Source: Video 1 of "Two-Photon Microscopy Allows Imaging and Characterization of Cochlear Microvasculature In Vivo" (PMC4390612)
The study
The authors apply two-photon laser scanning microscopy to the cochlea of adult female albino Dunkin-Hartley guinea pigs. In the living animals, anaesthetised with ketamine and xylazine, the bulla is opened and the mucosa wiped off, but the bone over the cochlea is not removed or thinned. They examine the small vessels of the lateral wall in living animals and in explanted cochleae.

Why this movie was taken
It is the example time series of a single XY image from a living animal. A fluorescent dextran injected intravenously labels the blood plasma, so vessel interiors appear bright (greyscale); the dye is FITC- or Texas red-dextran, and which one was used here is not stated. No drug or other test treatment is mentioned. According to the caption, a radiating arteriole is on the right and capillaries of the stria vascularis are on the left. One panel; 50 frames, printed clock 0.0 to 21.8 s, about 0.44 s per frame. Scale bar 40 µm. Gamma is set to 2 so that dark and bright areas can be seen together.

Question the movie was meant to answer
What can be seen of the cochlear vessels and their contents over time in a living animal with this method?

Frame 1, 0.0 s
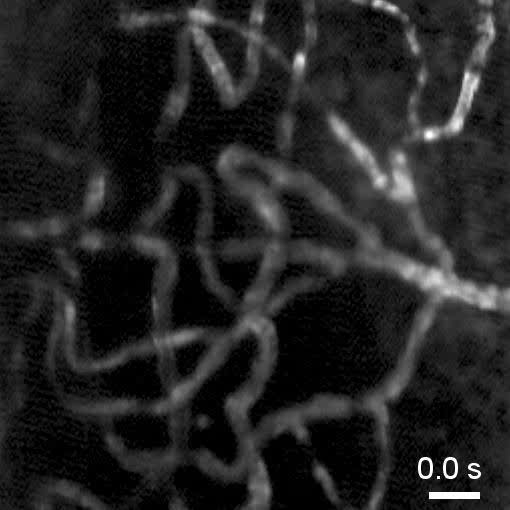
The lateral wall of the cochlea is fed by radiating arterioles, which supply separate capillary beds in the spiral ligament and the stria vascularis. The stria consumes a great deal of energy: its marginal and intermediate cells secrete potassium into the endolymph and maintain the roughly +80 mV endocochlear potential that drives hair-cell transduction. From other work, its capillaries are wide and tortuous, with tight-junctioned endothelium wrapped by pericytes and macrophage-like cells, forming the blood–labyrinth barrier. Here the dextran marks plasma, and blood cells exclude it, so the recording asks whether perfusion can be followed through intact bone in a living animal.

At this moment the vessels are open to plasma. The strial capillaries loop and join in a mesh, many about 15 µm across, and several converge on a brighter trunk on the arteriole side, probably part of the arteriolar supply. Narrower vessels there are broken into bright and dim stretches, as expected if red cells displace plasma, though one frame cannot show movement or direction. Dextran seems largely retained, since the tissue between strial capillaries is dark; the faint haze around the arteriole could be autofluorescence or out-of-focus light. Abrupt vessel ends probably mark where they leave the optical plane, rather than blockages.

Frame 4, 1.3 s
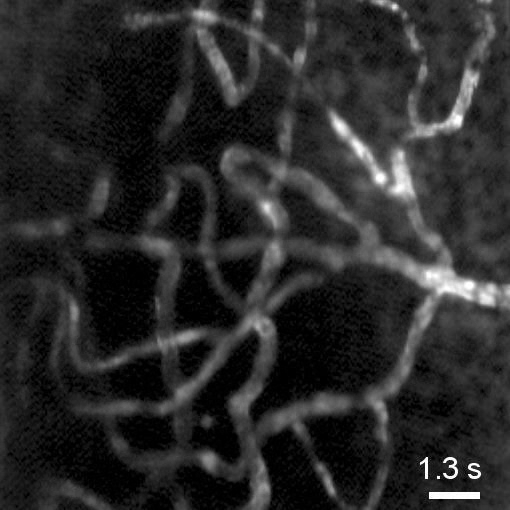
Blood is moving through this network. In the narrow ligament-side vessel next to the arteriole, a bright plasma stretch in the short cross-segment is gone by 0.4 s, and the adjoining bend is brightest at 0.9 s. A thin branch off a lower strial capillary begins with a dark gap that partly fills with dextran, and a bright patch appears in another strial capillary by 1.3 s. This fits red cells and plasma gaps passing in turn, which stationary plasma would not produce. Much of the beading, however, keeps its place from scan to scan and probably reflects vessel geometry. Only the changes on top of it report flow, and here they are replaced too fast to give a direction.

The vessels keep their calibre, with no visible constriction by pericytes or arteriolar muscle, and no new dextran leak appears. The brighter arteriole side at 1.3 s probably reflects a small focal shift, perhaps from breathing or pulse, since the surrounding tissue brightens too. In the same scan a capillary lights up as far as the strial loop, either because it comes into focus or because plasma arrives in it.

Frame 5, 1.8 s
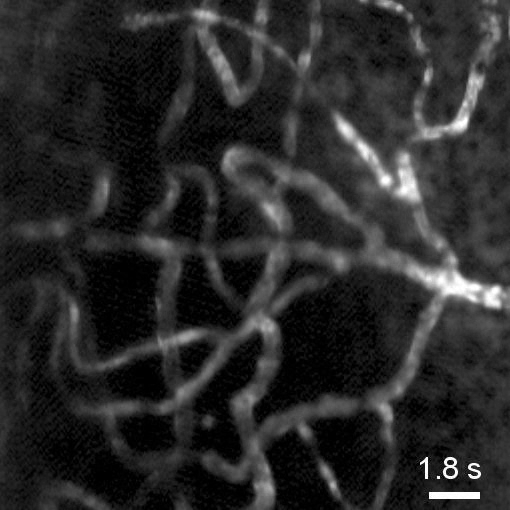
Blood keeps moving through both beds while the tissue makes one abrupt shift. In the arteriolar trunk, the separate bright plasma spots of 1.3 s have been replaced by a different, more continuous pattern around the branch point. In a lower strial capillary, the bright patch seen at 1.3 s has gone, leaving the bend evenly dim. The capillary that lit up as far as the strial loop at 1.3 s dims again at its lower end. The field as a whole is as bright as before, so plasma gaps passing with red cells behind them explain both losses better than a change of focus.

The tissue steps about 4 µm toward the arteriole side. The arteriole seems to move while the far stria barely does, but this comes from timing: each scan crosses the arteriole first and the far stria up to 0.4 s later, and the stria had already stepped when it was scanned at 1.3 s. The two beds therefore probably move together, a passive shift that leaves their calibres unchanged. A single step does not say whether breathing, pulse or some other movement caused it.

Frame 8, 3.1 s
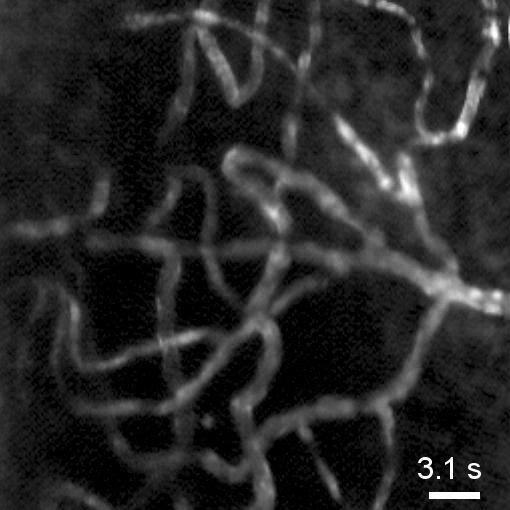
Perfusion continues in both beds, interrupted by a sudden tissue jolt. Around the arteriolar branch point, the trunk brightens to a nearly continuous stretch by 2.7 s, and the bend of the neighbouring ligament vessel also peaks then. At 3.1 s the arteriole side has jumped about 5–6 µm across the arteriole's axis. The jump lasts roughly 0.2 s, and the trunk, side branch, ligament vessels and tissue haze all dim by about a fifth together. Because haze and several vessels change as one, this is movement through focus rather than a loss of plasma. The smooth, dim lumen that replaces the beads in the side branch belongs to the same defocus. The stria, scanned later in the same pass, is caught after the tissue has sprung back, so its apparent stillness does not mean that it failed to move. A breath could produce such a jolt, but one event cannot show a rhythm.

The thin branch off the lower strial capillary is better evidence of flow: its bright stretch changes position and length between scans, as shifting groups of red cells and plasma would produce. Calibres hold, and no new dextran leak appears.

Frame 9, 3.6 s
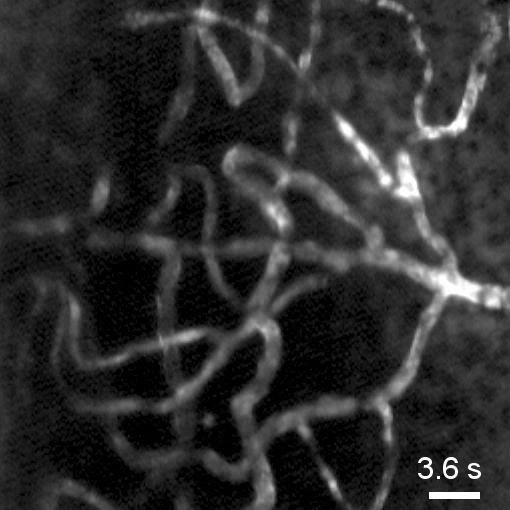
The arteriole side brightens again because the tissue has sprung back after the jolt of 3.1 s, not because more plasma has arrived. The branch point becomes a nearly solid bright junction, and the side branch, neighbouring ligament loop and surrounding tissue haze brighten with it as the loop returns by a few micrometres. Most strial capillaries look unmoved because they were scanned before or after the jolt, so this difference says nothing about how firmly each bed is held. The brightness regained matches that of 2.7 s, which makes 3.1 s a brief dip in a steadily bright phase rather than one trough of a repeating brightening.

Flow probably continues beneath that movement. In the descending limb of the strial loop, the bright patch seen at 3.1 s gives way to a more even lumen, and the side branch regains bright and dim stretches, although sharper focus could contribute there. The vessels show no clear calibre change, and the general haze does not indicate dextran leakage.

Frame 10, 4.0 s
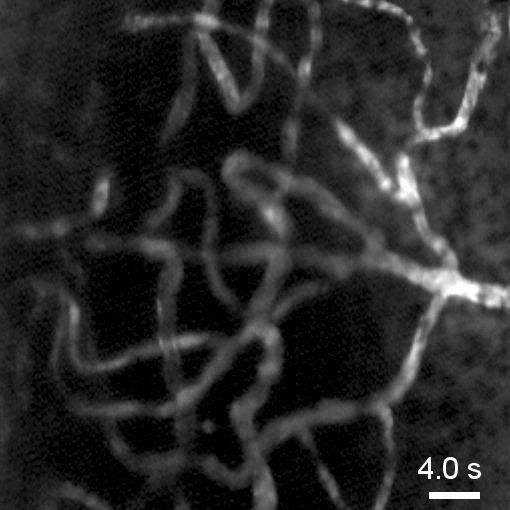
A second jolt passes through the tissue, and this time it catches the stria while blood flow continues. At about 4.2 s the central strial capillaries shift about 5 µm across the arteriole's axis, dim together and lose sharp edges and internal texture. The arteriolar trunk stays bright and in place because it was scanned a few tenths of a second earlier, before the jolt arrived, so no differing movement of the two beds need be assumed. The jolt has the same size and direction as that of 3.1 s and follows it by about 1.1 s. In guinea pigs under ketamine–xylazine, breathing runs at about 42–66 per minute and the heart at about 200–260 [PMC5033476], so breathing is the better match.

The shift also brings the crest of an arch between two upper strial capillaries into view at the edge of the field, so that gap was a limit of the field and not a break in flow.

The clearest sign of flow lies on the part scanned before the jolt: the link from the trunk toward the lower stria gains a compact bright stretch, probably plasma. The patch in the loop's inner limb persists, perhaps marking vessel geometry. No constriction or dextran leak is evident.

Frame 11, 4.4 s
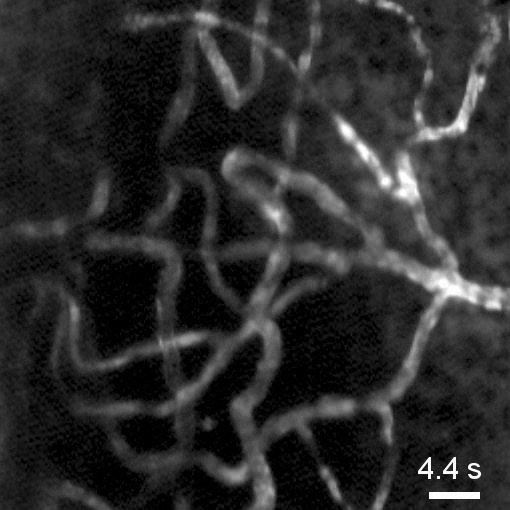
The strial capillaries return to place within one scan, as a brief jolt would predict and a fall in perfusion would not. The central loop's outer limb and the capillary beneath it regain brightness and sharper walls together. The arteriolar junction, scanned before the jolt last time, changes little by comparison. The arch joining two upper capillaries disappears again as its crest slides back out of the field.

Blood flow shows best where changes are local. The bright stretch in the link from the trunk toward the lower stria has gone. A descending ligament-side branch gains a bright stretch ending abruptly in a dim lumen, and the nearby thin branch shows a new bright spot, probably plasma between red cells. A lower strial capillary also brightens near its junction, while a far strial capillary loses its bright patch, although focus could contribute there. The inner-limb patch persists despite refocusing, favouring overlap or a bend in depth over passing plasma. Calibres appear unchanged, with no new dextran leak.

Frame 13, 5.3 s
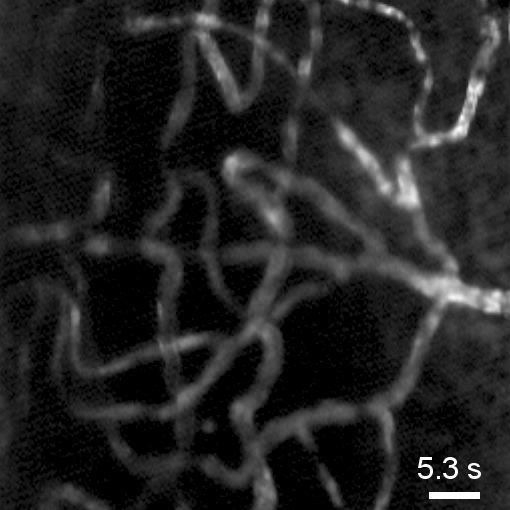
A third jolt moves the tissue, and this time it only partly springs back. Through 4.9 s the arteriolar junction and its side branch stay bright. At about 5.4 s the tissue jumps some 4 µm in the same direction as before and remains displaced to the end of the scan. The junction, neighbouring ligament vessels and surrounding haze have all dimmed, and faint vessel segments appear at the far edge of the stria. A plasma or flow change would not also dim the haze or reveal new segments, so a shift in depth fits better. The jolts at about 3.1, 4.2 and 5.4 s are 1.1–1.2 s apart, or 50–55 per minute. That lies within the breathing range reported for guinea pigs under ketamine–xylazine [PMC5033476] and far below the heart rate, so breathing is the likely driver, although no respiratory trace is shown.

Local changes still point to moving blood. The descending ligament-side branch loses its abrupt plasma boundary and fills more evenly, while the dark gap in the nearby thin branch is clearer, through passing red cells or the new focal position. The vessels show no clear constriction or dextran leak.

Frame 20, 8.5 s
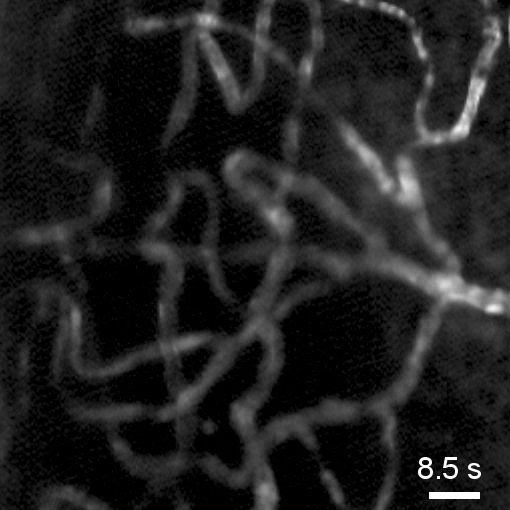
A plasma stretch can now be followed along a strial capillary, giving the first sign of direction. In the curved lower capillary a bright patch sits in its far limb at 6.7 s and about 26 µm further toward the central stria at 7.1 s, roughly 60 µm/s. That lies within the 30–100 µm/s reported for guinea pig strial vessels [PMC7806478]. In the link from the arteriolar trunk, dextran is brightest where the link divides at 5.8 s, forms a compact patch in its lower part at 6.2 s and is nearly even by 7.1 s, so plasma and red cells alternate there too.

The tissue stays in its displaced position, so vessels and haze remain dimmer throughout; this is sustained defocus, not a fall in perfusion. A small ripple of about 1 µm recurs every 1.1 s, as breathing would produce. A faint curved far-strial capillary visible in this position probably comes from depth, not recruitment.

A separate, local change begins beside the arteriolar side branch: the stria-facing end of the oblique ligament limb fades by about a third relative to the rest of that limb. Focus alone does not explain so local a loss. Its outline does not narrow, so red cells may be replacing plasma there, or that end may be sinking out of plane. No leak is evident.

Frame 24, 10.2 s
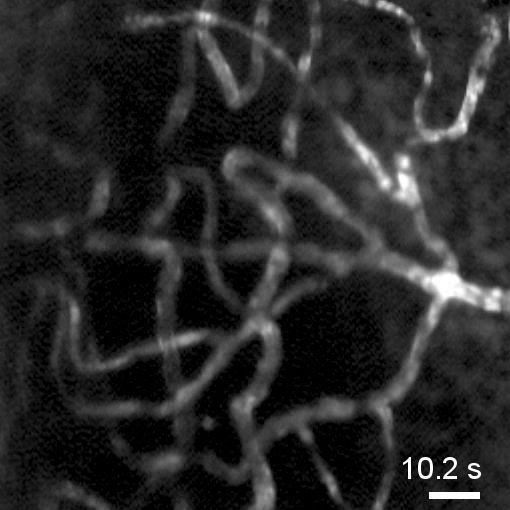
Plasma runs along the curved lower strial capillary a second time, and its direction can be read over three scans. A bright patch lies at the start of the far limb at 9.3 s, lower down it at 9.8 s, and beyond the bend toward the central stria at 10.2 s. The steps of about 21 and 29 µm give 50–65 µm/s, in the same direction as at 6.7–7.1 s, and within the reported strial range. On the ligament side, a compact plasma segment fills the mouth of the descending branch at 9.3 s and is gone by 9.8 s. A focal shift would not brighten this one lumen alone.

The arteriolar junction brightens at 8.9 s while the tissue haze around it is near its dimmest, so this is probably a plasma-rich stretch passing through the trunk rather than a change of focus. By contrast, at 9.8–10.2 s junction, link, central strial capillaries and haze all recover together as the whole tissue moves back toward its earlier position, ending about four seconds of displacement. The curved far-strial capillary breaks up again, as expected from a depth shift. The end of the oblique ligament limb does not recover with the rest. No clear constriction or leak appears.

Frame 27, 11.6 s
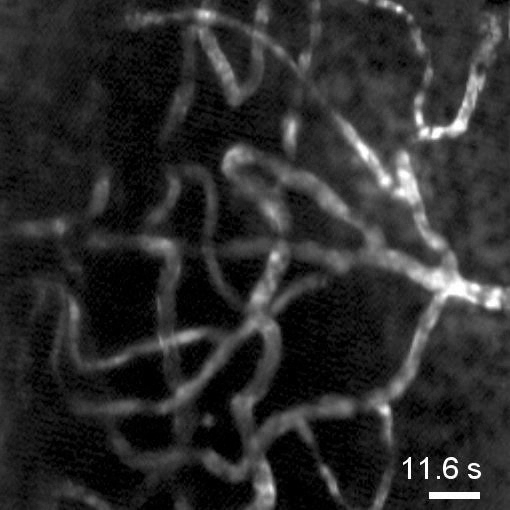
A plasma bolus enters the strial loop from the arteriolar side and can be followed through it. At 10.7 s a compact bright patch fills the loop's outer limb. By 11.1 s it has gone, and the short bridge between the limbs and the inner limb are strongly bright. By 11.6 s these have faded and the limb beyond the crossing is bright and grainy. The patch moved on in order over three scans, and taking the short bridge as its route gives steps of about 65 and 85 µm, or 150–190 µm/s. Passage round the whole loop would need a much faster first step, so the bridge is the more likely path, though overlapping vessels cannot be excluded. This is somewhat faster than the 30–100 µm/s reported for guinea pig strial vessels [PMC7806478], and it points away from the arteriole, as supply would. The inner limb keeps its fixed bright patch underneath, on which the bolus was superimposed.

Tissue movement is modest here: several upper strial capillaries fade at 11.1 s and recover by 11.6 s. In the narrow ligament vessels, dark gaps between bright plasma beads partly keep their places, so only some of them need be red cells. Calibres hold, with no evident leak.

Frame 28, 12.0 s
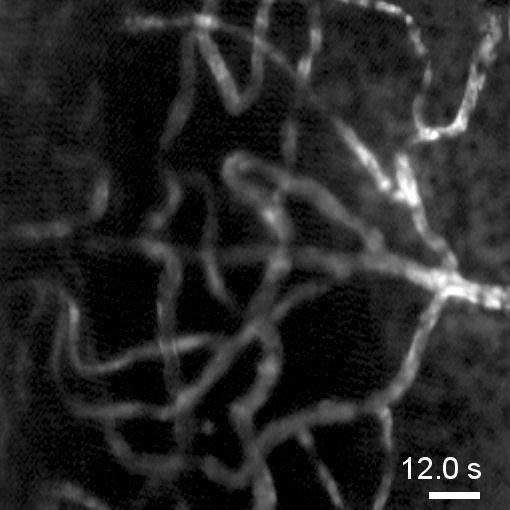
The plasma bolus leaves the limb below the strial loop and appears to divide at the junction beneath it. As that limb loses its brightness and grain, a bright stretch appears at the start of the descending capillary beyond the junction. Another appears in the lower part of the thin capillary beside the loop, which meets the same junction. Both lie directly downstream of the limb that was bright at 11.6 s. The proposed route from the arteriolar side through the loop therefore gains support, and one feeding limb seems to supply two capillaries. Overlap of vessels at the junction remains possible.

A jolt at about 12.2 s moves the loop and the capillaries above it about 5–6 µm and dims them for part of a second. The arteriolar junction stays bright and in place because it was scanned first, so this need not mean that the beds move differently, and perfusion need not have fallen. The inner-limb patch persists, consistent with a fixed feature, and the short bridge between the limbs remains visible. Calibres hold, with no evident leak.

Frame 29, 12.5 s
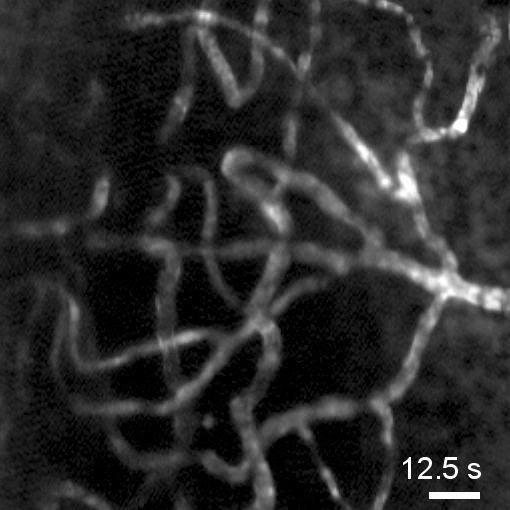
Both daughters of the plasma bolus move on, so direction can be read in two strial capillaries at once. In the descending capillary below the loop the bright stretch has advanced about 65 µm from the junction, roughly 150 µm/s. In the thin capillary beside the loop it has moved about 50 µm away from the junction, up toward that vessel's arch, roughly 120 µm/s, leaving the lower part evenly dim. Red cells following the plasma explain the dimming behind each stretch. Blood thus runs from the arteriolar side through the loop and then out along both capillaries.

An upper strial capillary also gains a compact patch, and in the ligament-side vessel near the arteriole the brightest plasma moves from one end of the cross-segment to the other, though one scan cannot show whether those two travelled.

The stria has meanwhile sprung back about 4 µm and sharpened, ending the jolt caught at 12.0 s. The inner-limb patch persists, as expected of a fixed feature. Calibres hold, with no evident leak.

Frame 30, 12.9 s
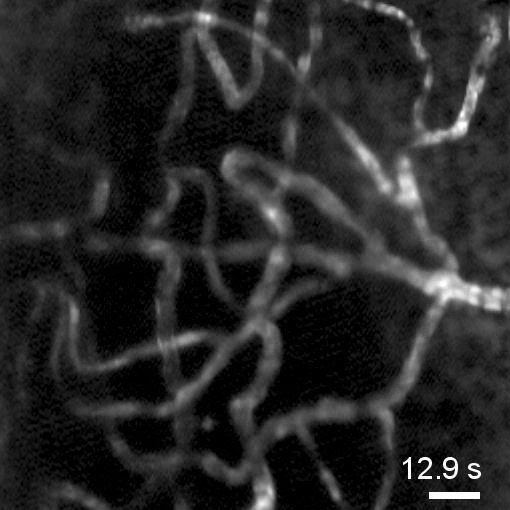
The plasma stretch in the descending capillary below the loop travels on. The lumen darkens where it meets the vessel from the arteriolar link, and the bright stretch now lies about 55 µm further along, roughly 125 µm/s. With the preceding scans this makes a continuous run away from the loop, so direction in this capillary is well supported. The compact patch in the upper strial capillary is gone one scan after it appeared, leaving an evenly dim lumen while its neighbours change little, so passing plasma fits better than defocus. The bright spot at the crossing below the loop returns, where overlapping vessels may contribute.

Another jolt, at about 13.0 s, dims the strial side of the arteriolar junction and nearby ligament vessels while they are being scanned. The outer trunk, scanned just before, stays bright, so a change in red-cell content is not needed to explain the difference. Faint far-strial segments also join as the focus shifts. Calibres hold, with no evident leak.

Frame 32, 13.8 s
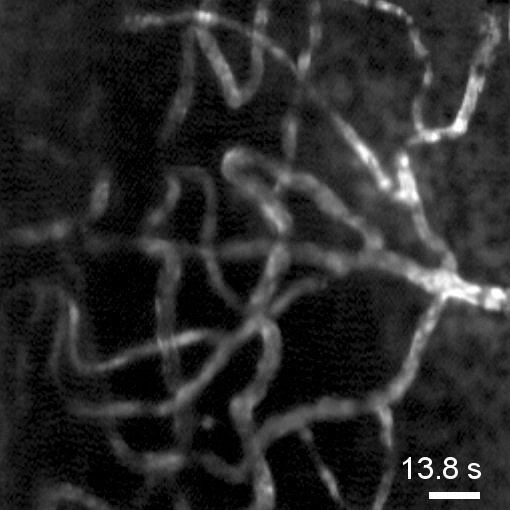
Blood moves on through the lower strial bed while the tissue recovers from another jolt. The bright stretch in the descending capillary below the loop has cleared by 13.4 s, as red cells replacing plasma would produce. In the curved lower capillary, a short bright stretch appears at the bend by 13.8 s while its far limb dims. It lies where earlier plasma stretches arrived after coming down that limb, so the same flow probably delivered it, although this time no clear patch was seen upstream.

On the arteriole side, a jolt of about 4 µm at 13.5 s dims the junction's strial end, the side branch and nearby ligament vessels. By 13.8 s they brighten and become grainier together, while faint far-strial segments fade again. Focus explains most of that change without a large change in red cells, and the sharper grain in the side branch may partly show red cells against plasma. The end of the oblique ligament limb stays fainter than at the start despite the good focus.

The inner-limb patch remains, consistent with a fixed feature. Calibres hold, with no evident leak.

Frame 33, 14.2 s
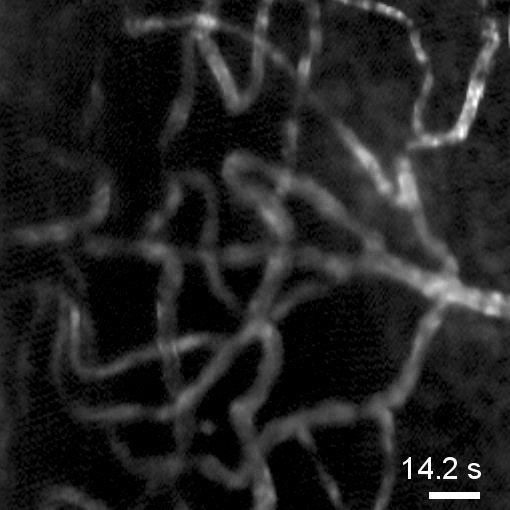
The tissue jumps about 5 µm and this time stays displaced to the end of the scan, while perfusion probably continues. The arteriolar junction, side branch, neighbouring ligament vessels and tissue haze dim together, as do the strial capillaries. The side branch loses the grain that suggested red cells at 13.8 s, so that texture depends on focus. Meanwhile a far-strial capillary joins round its bend and a faint segment appears beyond it. The whole field now shares the shift, as it did after 5.3 s, so this is a change of position and depth rather than a fall in dextran or flow. The jolts at about 12.2, 13.0, 13.5 and 14.2 s are less evenly spaced than those at 3–5 s, so breathing alone may not account for them.

The curved lower strial capillary loses its short bright stretch, probably plasma moving on, though the depth change contributes. The thin branch now fills where it leaves its parent capillary, probably with plasma, although focus may contribute here as well. The inner-limb patch softens but stays. Calibres hold, with no evident leak.

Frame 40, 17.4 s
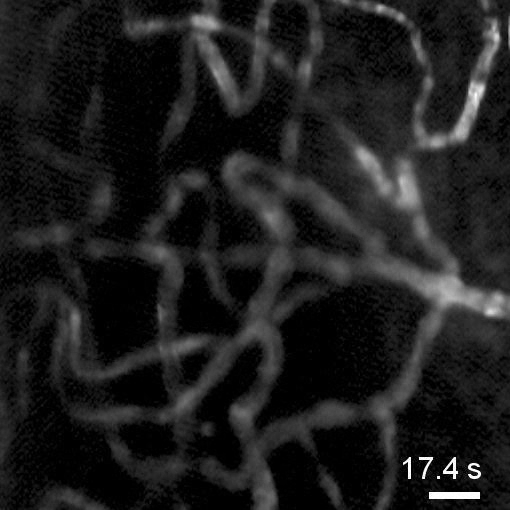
Blood keeps moving through both beds while the tissue stays in its displaced, dimmer position. In the ligament-side vessel by the arteriole, a compact plasma patch fills the middle of the long limb at 15.1 s only, and another lies in the short cross-segment at 16.0 s, as expected when plasma stretches alternate with red cells. A far-strial capillary gains a bright stretch at 16.5 s that has faded by 16.9 s. None of these shows direction.

The arteriolar junction varies by only a few per cent and has no clear cycle, but the tissue still ripples by about 1 µm every 1.1 s, as breathing at about 55 per minute would produce. By 17.4 s the arch beside the loop has lost continuity at its crest and faint far-strial segments are visible; the displaced focus, with passing red cells in the arch, explains this better than reduced perfusion.

The main local change is in the oblique ligament limb beside the side branch. Its stria-facing end loses nearly half its brightness relative to the rest of the limb, and the bright edge retreats by about 10 µm. The remaining outline is not narrower, so constriction is not shown; displaced plasma or a segment leaving the plane fits better. No leak is evident.

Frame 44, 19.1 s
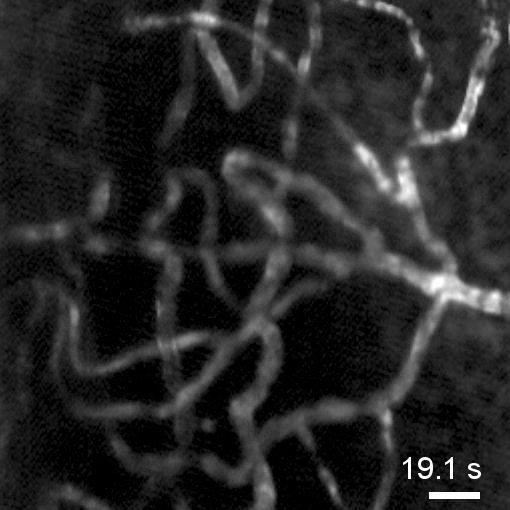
Blood keeps passing through the lower strial supply while the tissue, displaced since 14.2 s, returns to its earlier position. The strial end of the link below the arteriolar junction fills with a bright stretch at 17.8 s that is gone by 18.2 s, as a passing plasma gap would produce, since nearby vessels barely change. By 19.1 s the descending ligament-side branch brightens at its mouth, probably with plasma, though sharper focus contributes. Neither event shows direction.

From about 18.7 s the junction, side branch, strial capillaries and tissue haze brighten together, and faint far-strial segments fade. This repeats the recovery at about 10 s and fits a depth shift rather than a rise in perfusion. Dim phases at about 5–10 s and 14–18.5 s thus alternate with brighter ones on a cycle of about 9 s, much slower than the breathing ripple. Its cause is not shown.

The stria-facing end of the oblique ligament limb does not recover. Only a faint thread continues from the remaining bright stretch toward the upper stria, so that end has lost dextran signal through changed contents or local depth. Elsewhere calibres hold, with no evident leak.

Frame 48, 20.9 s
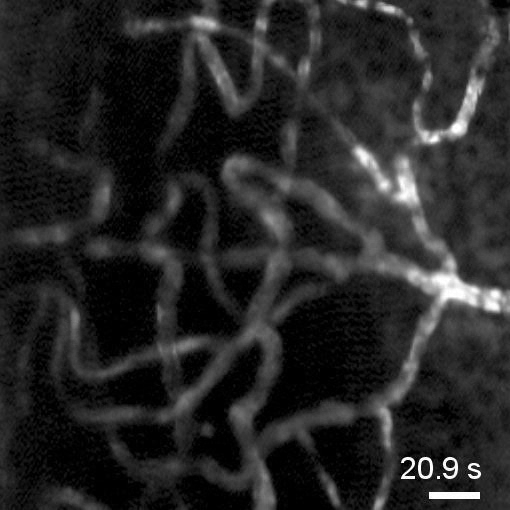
The stria is displaced again by a jolt while blood keeps flowing. At about 21.1 s, during this scan, its capillaries shift about 4 µm and the loop dims, inner-limb patch included. The arteriolar junction, scanned just before the jolt, is in place, bright and grainy. The same scan timing explains the scans at 4.0 and 12.0 s, so the contrast is no evidence that the two beds move differently or that strial perfusion fell.

The arch between two upper strial capillaries reappears at the field edge as the tissue slides into view, and a faint far-strial continuation probably comes from depth.

In the ligament-side vessel, a compact bright patch at the bend at 20.0 s has faded by 20.5 s while the surrounding tissue stays similarly bright, which favours passing plasma over focus. The bend has held such patches before, so its shape may help to make them conspicuous. The end of the oblique ligament limb remains faint even in this brighter phase. Calibres hold elsewhere, with no evident leak.

